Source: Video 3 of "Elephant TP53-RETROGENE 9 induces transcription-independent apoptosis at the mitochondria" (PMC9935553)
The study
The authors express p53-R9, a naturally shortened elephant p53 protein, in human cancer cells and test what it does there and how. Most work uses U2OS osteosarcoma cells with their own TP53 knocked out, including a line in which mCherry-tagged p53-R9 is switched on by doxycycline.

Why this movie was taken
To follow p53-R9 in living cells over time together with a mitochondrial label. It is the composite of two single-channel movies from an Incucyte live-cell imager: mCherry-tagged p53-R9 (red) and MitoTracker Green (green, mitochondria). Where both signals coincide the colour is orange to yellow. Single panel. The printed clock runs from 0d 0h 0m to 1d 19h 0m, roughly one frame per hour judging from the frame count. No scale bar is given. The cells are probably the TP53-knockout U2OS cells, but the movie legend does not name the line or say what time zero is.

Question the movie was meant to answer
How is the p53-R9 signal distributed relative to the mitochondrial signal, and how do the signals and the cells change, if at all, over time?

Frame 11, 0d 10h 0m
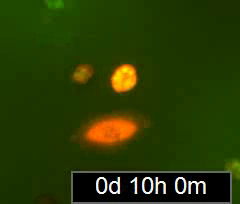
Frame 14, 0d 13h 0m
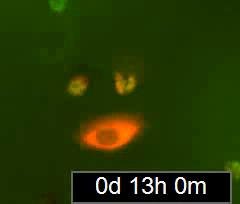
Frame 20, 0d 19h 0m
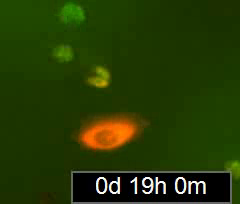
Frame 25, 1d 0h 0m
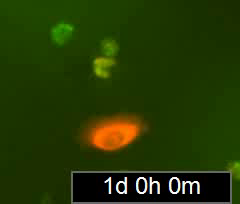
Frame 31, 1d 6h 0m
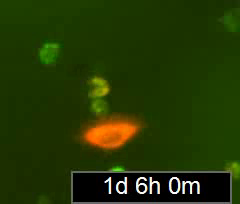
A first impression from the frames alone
Rupture separates a quickly lost p53-R9 pool from one retained for more than a day. Frames: between 10 and 11 h the compact corpse gives way to a p53-R9-rich, MitoTracker-poor balloon that nearly vanishes by 13 h. The forked remnant keeps p53-R9 together with MitoTracker, and its p53-R9 changes little from about 16 h onward. Knowledge: freely soluble protein should leave a ruptured cell quickly. Inference: before rupture p53-R9 was in at least two states, one soluble and one bound to mitochondria, aggregated or sealed in unruptured lobes. Spontaneous rupture thus acts as a crude fractionation that the intact cell's clipped signal cannot provide. Because MitoTracker also fell at rupture, retention does not by itself identify mitochondria as the anchor.

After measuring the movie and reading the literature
Bursting corpse loses most, not all, p53-R9
In one dead cell (1 of 1 seen to burst), roughly four fifths or more of the red p53-R9 signal left within about five hours while a small forked remnant stayed red for more than a day; what holds that last part cannot be told from this movie.

What cannot be tested comes first: there is no free-mCherry corpse, no dye for membrane integrity and no protein marker of mitochondria. The mechanism of retention is therefore open.

What is seen, in 1 of 1 ruptures: the upper cell collapses at 7 h, stays compact to 10 h, and at 11 h carries a smooth balloon rich in mCherry-p53-R9 and nearly without MitoTracker, beside a forked remnant. In the separate channel movies the red sum falls from at least 151,000 (clipped) to about 26,500-30,000 at 16 h, then declines slowly. The kept part is about a fifth or less and lasts over a day. An unsaturated corpse at the edge does not change when the balloon appears, and a green-only corpse is almost free of red, so lamp, focus and dye spill-over do not explain it. A second corpse loses 65% of its red in one hour, but has no balloon, also shrinks in green and could have lost a fragment, so it is only a possible repeat.

The simplest reading is secondary necrosis. Ballooning after caspase-3 activity and escape of inert cargo from permeable apoptotic cells are published. The lost part was very probably soluble; the paper's fractionation also has most mCh-p53-R9 in the cytosol lane.

The first reader's two states before rupture are only half supported. The soluble one is likely. The held one could be bound protein, protein in lobes that stayed sealed, or protein trapped as the corpse condensed. Measurements against a mitochondrial anchor: red and green inside the lobes match hardly better than shifted controls, and no better at 13, 16 and 17 h; green in the remnant rises after rupture, so a dye still binding to dead material may be part of it; and free mCherry is found in the mitochondrial fraction of the paper's own control, more strongly than p53-R9. Shorter mCherry-positive bands leave room for cleaved tag in the lost pool.

The paper plots two pools in a population and, in the text I read, does not mention the rupture. SI6 shows the overlap with mitochondria in fixed cells. The nearest opened paper is PMC8720079. What is left as new is one corpse of one tagged protein: well measured, ordinary in kind. A free-mCherry corpse filmed with an impermeant DNA dye would decide it.

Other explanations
1. Sealed lobes that still hold soluble protein. For: smooth, stable lobes; cell lobed at 7 h. Against: green also fell by about two thirds at rupture and lobe red fell from clipped to about 90-120 counts. About 30%. Test: membrane-impermeant DNA dye; cannot be run here.
2. Trapping after death, not special to p53-R9. For: free mCherry is itself in the mitochondrial lane of Fig 8C, clearly stronger than the p53-R9 band, also in the uncropped blot; Texas Red dextrans tended to stick to cell constituents. Not excluded; it overlaps with 'cannot diffuse'. Test: free-mCherry corpse; none in the movies.
3. Two molecular species. Shorter mCherry-positive bands accompany mCh-p53-R9 and, in Fig 8C, are seen in the cytosol lane only, so the lost pool may be partly cleaved tag. Cleaved mCherry can also persist in lysosomes (PMC3931630). Open.
4. Bleed-through: rejected.
5. Focus, lamp or drift: rejected for the rupture, since the edge corpse is unchanged and unsaturated. The lower cell is steady too but clipped, so weaker.
6. Compression: explains the blocky balloon ghost, not the drop.

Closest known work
Nearest, PMC8720079 (opened): in apoptosis-driven secondary necrosis preloaded dextrans are almost all lost once cells are permeable. Same release step; differs in flow cytometry and inert probes. Left as new: only that a tagged p53-R9 corpse shows the same release with a lasting residue, in 1 cell.
PMC9935553 (source, opened): same protein in cytosolic and mitochondrial fractions; population lysate.
PMC5216131 (opened, passages): DFNA5 cleavage by caspase-3 drives ballooning after apoptosis, with time-lapse; no tagged cargo split in two.
PMC3407092 (opened, passages): digitonin washout separates retained from released cytochrome c and Smac; same logic done on purpose.
PMC3931630 (opened, passages): tag cleavage and persistence of mCherry.
PMC10657445 and PMC3248115 (abstracts only, not opened): NINJ1 in secondary necrosis; Tid1 and mitochondrial p53.

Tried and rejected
Whole-object red-green correlation (0.85-0.9): dropped, inflated by edges. Core correlation as evidence for mitochondria: dropped, barely above shifted controls. My first figure of 'at least 82% lost': widened to about 78-82% or more, since the retained part depends on aperture. 'Green rises in every corpse': narrowed. The remnant rises cleanly to 21 h; the left corpse rises but drops at its step; the green-only corpse is partly outside the frame early, so only its later rise (about 51 to 61) counts. Late remnant green (after about 1d 13h): dropped, corpses touch. Left corpse as a full second rupture: narrowed to a possible repeat. Bleed-through, focus and lamp rejected. No free-mCherry corpse found in the movies opened.

